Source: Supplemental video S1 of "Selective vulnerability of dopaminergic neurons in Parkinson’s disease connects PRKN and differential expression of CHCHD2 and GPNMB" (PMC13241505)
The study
The authors put a fluorescent reporter (mCherry or EGFP) into the tyrosine hydroxylase (TH) locus of human iPSCs from a healthy control and Parkinson's disease patients with PRKN mutations, differentiate them into dopaminergic neuron-containing cultures, and compare mitochondria and gene expression in TH-positive and TH-negative cells.

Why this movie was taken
As a proof of concept for the TH-EGFP line, which leaves the red channel free for mitochondrial markers. The culture is unsorted and live. Green is EGFP, marking TH-expressing (dopaminergic) cells; red is Mito-DsRed, a mitochondrial label delivered by lentivirus 48 h before imaging. Red without green therefore lies in EGFP-negative cells; overlap looks yellow-orange. No drug is mentioned. The text indicates a healthy-control line, but the movie's caption does not give the genotype. Single panel, confocal, 40x oil objective. The methods state 1 frame per second for three minutes; the file has 60 frames, so its real interval is uncertain. No clock or scale bar is visible in the frames supplied.

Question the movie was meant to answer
Can mitochondrial behaviour be followed over time in EGFP-positive and EGFP-negative cells of the same culture, and what do the mitochondria do in each?

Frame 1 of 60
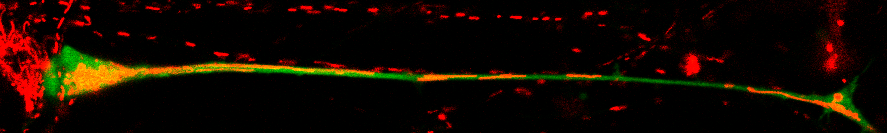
A dopaminergic neuron lies among cells that have not switched on TH. EGFP from the TH locus fills its soma and the long, thin neurite, which ends in a splayed tip that is probably a growth cone or branch point. Mito-DsRed marks mitochondria in both cell types, so it shows where they are and what shape they have, but not directly how well they respire.

Neurons need mitochondria far from the soma for ATP supply and calcium buffering. In other neurons, kinesin-1 carries them outward and dynein back, linked through Miro and TRAK, while anchors such as syntaphilin hold many axonal mitochondria still. Parkin helps clear damaged ones, which is why PRKN patient lines are of interest; this movie tests whether the organelles can be followed by cell type.

At the start, the TH-positive neuron has mitochondria crowded where the soma tapers into the neurite, leaving a sparsely labelled part of the soma that is probably nucleus. Long mitochondria, or unresolved chains, line the neurite, with EGFP-only gaps between them and more in the tip. An EGFP-negative neighbour packs a dense network against the soma, and rows of short, separate mitochondria trace otherwise invisible EGFP-negative neurites. Which of these are moving cannot yet be told.

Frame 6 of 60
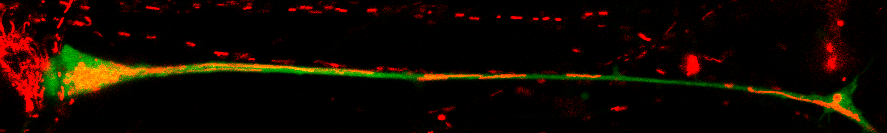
An EGFP-negative neurite well away from the TH-positive soma is already carrying a mitochondrion. A short organelle runs past stationary neighbours in one direction, toward the soma end of the field, covering more than twice its own length over these frames (about 5 to 15 s, depending on the true interval). If it is 1 to 2 µm long, that is roughly 0.15 to 1 µm per second, close to the 0.25 to 1 µm per second given for motor-driven axonal transport (PMC8077471). Most other mitochondria in EGFP-negative neurites stay put and are probably docked or paused. Anchors such as syntaphilin could hold them, but the movie does not show the mechanism.

The TH-positive neuron moves little. The EGFP-only stretch before the tip stays empty and the tip keeps its cluster; one strand in the part of the neurite nearest the soma only edges its far end outward.

The EGFP-negative neighbour's dense network is less still: strands bordering its unlabelled spaces change outline slightly, without net travel. That fits local wriggling on the cytoskeleton, though small focus shifts could contribute, and fusion or fission cannot be resolved. Its blurred overlap with EGFP at the contact is probably one cell lying over another.

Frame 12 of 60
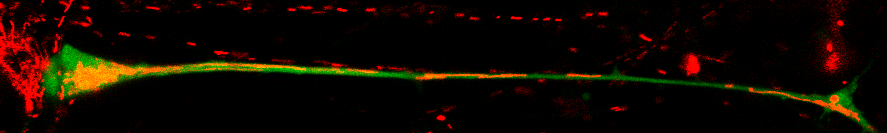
The mitochondrion travelling in the distant EGFP-negative neurite ends its run: it covers nearly two more body lengths, then halts about two-thirds of the way through this interval and stays there, dimming as it arrives. Running and then pausing is typical of mitochondria carried by motors (PMC8077471), although the dimming means it may also have moved partly out of focus. Other mitochondria in the EGFP-negative neurites show only slight local shifts.

The TH-positive neuron starts to rearrange one of its long mitochondria. In the half of the neurite nearer the soma, the far end of one strand draws back toward the soma and exposes the beginning of a new EGFP-only gap. Shortening or a pull from the soma side would look the same. The neurite's EGFP outline does not slide with it, so the neurite as a whole is not being dragged. Nearer the tip, the long mitochondrion and the empty stretch behind it keep their places. At the tip, one rounded mitochondrion shifts slightly; Mito-DsRed fills it to its centre while EGFP dips there, as expected where a solid organelle displaces cytosol, so it is not evidence of a ring or of damage.

The EGFP-negative neighbour's network keeps bending around its unlabelled spaces, while mitochondria at the nearby TH-positive soma barely move. This supports local movement within that neighbour, probably cytoskeletal jostling.

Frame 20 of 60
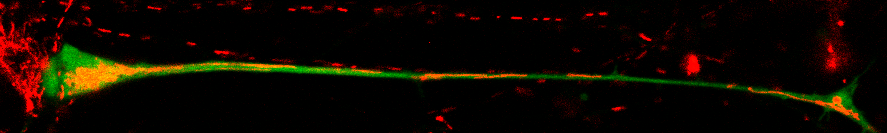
EGFP-negative neurites now carry mitochondria in opposite directions. Close to the TH-positive soma, a mitochondrion leaves a curved cluster and advances steadily away from that soma, by about one and a half lengths, toward the next stationary one. If it is 1 to 2 µm long, that is a few tenths of a micrometre per second or less, at or below the lower end of motor-driven axonal transport. Just beyond, a second stationary mitochondrion shifts slightly and dims but stays. Farther along, beside the TH-positive neurite, a smaller mitochondrion that had been still sets off late in the interval the other way, about three to four times faster. Which way each neurite's microtubules point is unknown, so kinesin and dynein cannot be assigned.

The TH-positive neuron is rearranging too. The strand whose far end was drawing toward the soma stops after opening an EGFP-only gap about as wide as a short mitochondrion is long. Beyond it, another long mitochondrion slides a little toward the tip. Nearer the tip, mitochondria and empty stretches persist.

The EGFP-negative neighbour's network continues to bend without a clear trend in its unlabelled space. A few moving organelles are too few to compare cell types.

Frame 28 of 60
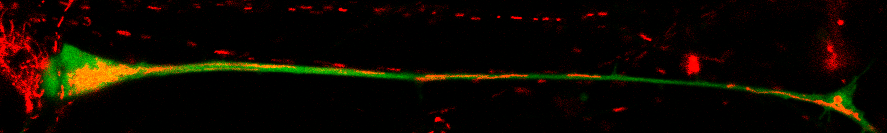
In the EGFP-negative neurite near the TH-positive soma, the travelling mitochondrion catches up with the next one, which had stayed put. It closes the gap steadily, always in the same direction, then slows as the two overlap, and by the end they appear as a single short body. A fainter stationary mitochondrion just beyond keeps its place. Sustained one-way movement favours motor transport over jostling. The arrival could be docking at a shared site, a pause while passing, or the start of fusion; Mito-DsRed labels both organelles alike and cannot show whether their contents mix. In the EGFP-negative neurite beside the TH-positive one, the faster mitochondrion also slows and stops against a stationary cluster early in the interval. Two travellers stopping beside resident mitochondria could reflect shared docking sites, though two cases prove nothing.

The TH-positive neuron makes small adjustments only. The long mitochondrion that was sliding tipward settles a little farther out, and the far end of a strand nearer the soma draws back by about the length of a short mitochondrion. The new EGFP-only gap and the empty stretch before the tip persist, and the splayed tip does not advance. The EGFP-negative neighbour's network keeps flexing, without clear net travel.

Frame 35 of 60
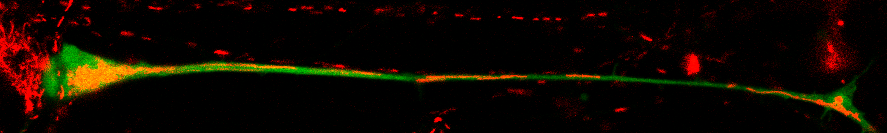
The joined pair of mitochondria in the EGFP-negative neurite near the TH-positive soma stays together. Neither organelle has emerged on the far side, so docking at a shared site, a long pause in passing, or fusion all remain possible. The body's two ends creep slightly farther in the direction of the earlier run, by only a fraction of its length, much more slowly than before. The stationary mitochondrion just beyond does not move with it, so drift of the neurite is unlikely; weak motor pull on one member of the pair, or pull against an anchor, would fit. Whether the two matrices have joined remains unknown.

The TH-positive neuron is in a quiet spell: its long mitochondria and EGFP-only gaps, including the one opened earlier, persist with only small wavering of their ends, and the tip keeps its cluster and rounded organelle. Such spacing would fit local supply of ATP and calcium buffering, though neither function is measured here. The EGFP-negative neighbour's network still flexes, its unlabelled space fluctuating without a trend, so its motion looks like back-and-forth jostling rather than sustained redistribution.

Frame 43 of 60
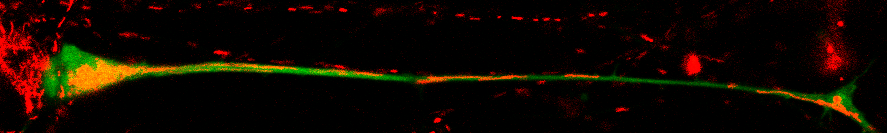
The TH-positive neuron is now shifting a mitochondrion close to its tip. Just before the tip, the soma-side end of a long mitochondrion, or unresolved chain, holds its place at first. It then draws steadily toward the tip in the second half of the interval, lengthening the EGFP-only gap behind it. The small mitochondrion on the soma side of that gap stays put, so the neurite is not simply drifting as a whole. The organelle may be hauled outward by motors, probably kinesin if this neurite is an axon with its microtubule plus ends outward. Its far end is lost in the tip cluster, however, so shortening or bunching would look the same. Fission is less likely, because no detached piece is left behind. Nearer the soma, the far end of another strand edges outward again, while the gap opened earlier keeps its width.

In the EGFP-negative neurite near the TH-positive soma, the joined pair begins to lengthen in the direction of the earlier run, its leading end reaching toward the stationary mitochondrion beyond. The traveller is probably starting to move past its partner. Most other mitochondria in EGFP-negative neurites stay put, and the neighbour's network only fluctuates around its unlabelled space.

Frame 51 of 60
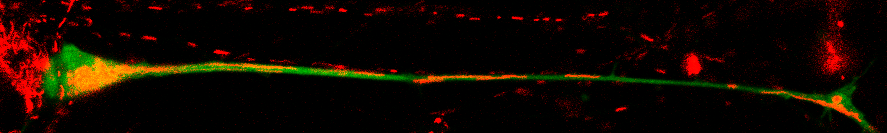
The TH-positive neuron parts what had looked like one long mitochondrion. In the half of its neurite nearer the soma, a gap opens within one strand near the end of the interval; the tip-side piece starts moving outward and the cut end on the soma side stays close behind. This could be fission, with Drp1 cutting between opposing pulls, or the separation of two organelles that overlapped; the label cannot tell. Before the tip, the other long mitochondrion finishes drawing tipward and stops soon after the middle of the interval, while the small one behind it stays put, so that pull or shortening was a single episode.

In the EGFP-negative neurite near the TH-positive soma, the traveller moves on. The joined body stretches, then a bright mitochondrion leaves on the far side and runs onto the next stationary one, overlapping it. A fainter mitochondrion remains exactly where the first resident had been. That is what passing predicts: a traveller paused beside a docked mitochondrion, then resumed in the same direction. Brief fusion followed by division at the same place remains possible, because mixing was not measured. The EGFP-negative neighbour's network still only fluctuates.

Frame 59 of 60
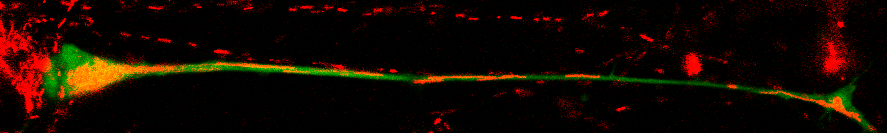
The TH-positive neuron now transports a long mitochondrion along its neurite. The tip-side piece that had just parted moves outward by about its own length without changing length, so the whole organelle travels; it slides alongside a stationary strand and enters the EGFP-only gap opened much earlier. Meanwhile the end of the soma-side piece draws back toward the soma by a similar distance, leaving a long stretch of that track empty. Movement in opposite directions within one neurite, at about the pace of the EGFP-negative traveller or slightly faster, is best explained by opposing motors, probably kinesin and dynein, although retraction of the soma-side piece could include shortening. Nearer the tip, mitochondria hold still, and the contact between the rounded mitochondrion and its cluster varies from frame to frame as before.

In the EGFP-negative neurite near the TH-positive soma, the travelling mitochondrion passes a second resident. The stretched body resolves into a bright leading organelle and a fainter one behind, which lies where a faint stationary mitochondrion had been before the traveller arrived. The three bodies are therefore most simply one traveller and two residents, with no need for fission.

The reporters do allow mitochondria to be followed in both cell types, and both show directed movement. One TH-positive neuron cannot establish a cell-type difference.

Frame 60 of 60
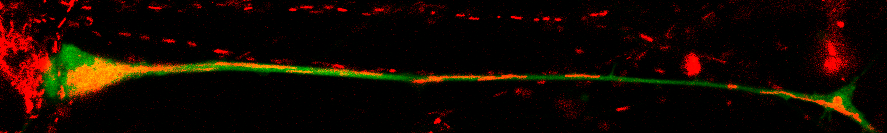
Both cell types are still moving mitochondria in the last frame. In the EGFP-negative neurite near the TH-positive soma, the traveller that passed two residents advances by about a third of its length, widening the gap to the fainter one behind. The two residents barely shift, so the neurite is not drifting as a whole. If the organelle is 1 to 2 µm long, this step implies roughly 0.1 to 0.7 µm per second, allowing for the uncertain interval. That is plausible for motor transport with intermittent pauses, although one step cannot show that the run will continue.

In the TH-positive neuron, the long mitochondrion moving outward also takes a further small step toward the tip, and the soma-side piece draws back a little more, continuing the trend of the previous frames. Nearer the tip its mitochondria and empty stretches stay in place, and the rounded mitochondrion is unchanged beyond frame-to-frame variation.

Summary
Neurons place mitochondria along their neurites to supply ATP and buffer calcium. In other neurons, motors move these organelles along microtubules and anchors hold them still. Here, most mitochondria stayed put (about 1 min at one frame per second, or 3 min if the frames span the stated duration), but both cell types moved some.

In the TH-positive neuron, one strand's far end drew somaward by frame 18 and opened a lasting EGFP-only gap. The mitochondrion before the tip drew tipward in frames 39–48 (38–47 s, or about 2–2.5 min), then stopped. From about frame 49, another strand parted: a long piece travelled outward by more than its own length while the soma-side end drew back.

In EGFP-negative neurites, one mitochondrion ran toward the soma end of the field and halted (frames 1–10), and a small, faster one did likewise beside the TH-positive neurite (frames 16–23). Near that soma, a third left a cluster around frame 12, paused beside one resident mitochondrion (about frames 27–43), passed it and a second, and was still advancing at frame 60.

The EGFP-negative neighbour's dense network flexed without clear net travel. Neither ATP supply nor calcium was measured.

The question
Largely yes for following them. Frames 1, 12, 35, 51 and 60 keep the two populations recognizable, although Mito-DsRed becomes noisier late on. Mitochondria were mostly stationary in both, with directed movement in EGFP-negative neurites (frames 1–28, 44–60) and in the TH-positive neurite (frames 8–24, 39–60).

The movie does not establish a cell-type difference. It has one TH-positive neuron, unidentified EGFP-negative cells, an uncertain interval and no proven fusion or fission. It also says nothing about PRKN mutation or mitochondrial health.

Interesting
1. The TH-positive neurite holds long mitochondria, whereas thin EGFP-negative neurites hold short, separate ones. In human midbrain organoids the axonal difference ran the other way, shorter in dopaminergic neurons (PMC12849627), while cortical dendrites have long and axons short mitochondria (PMC6258764). Compartment may therefore matter more than TH. The contrast is clear, its cause uncertain. Stain for TH, MAP2 and ankyrin G, then compare matched compartments.

2. The TH-positive strand parted and its pieces moved in opposite directions at similar speed. Fission under opposing motors, or separation of overlapping organelles, could explain it. The movement is secure, the cause a guess. Photoactivating the matrix of one part beforehand would show whether it was continuous; Drp1 inhibition would test fission.

3. An EGFP-negative traveller stalled beside one resident mitochondrion but passed the next with little delay, leaving both in place. A shared docking site, crowding, or brief fusion could cause the stall. The passing is fairly secure; matrix mixing is unknown. Photoactivatable matrix label with syntaphilin loss would separate these.

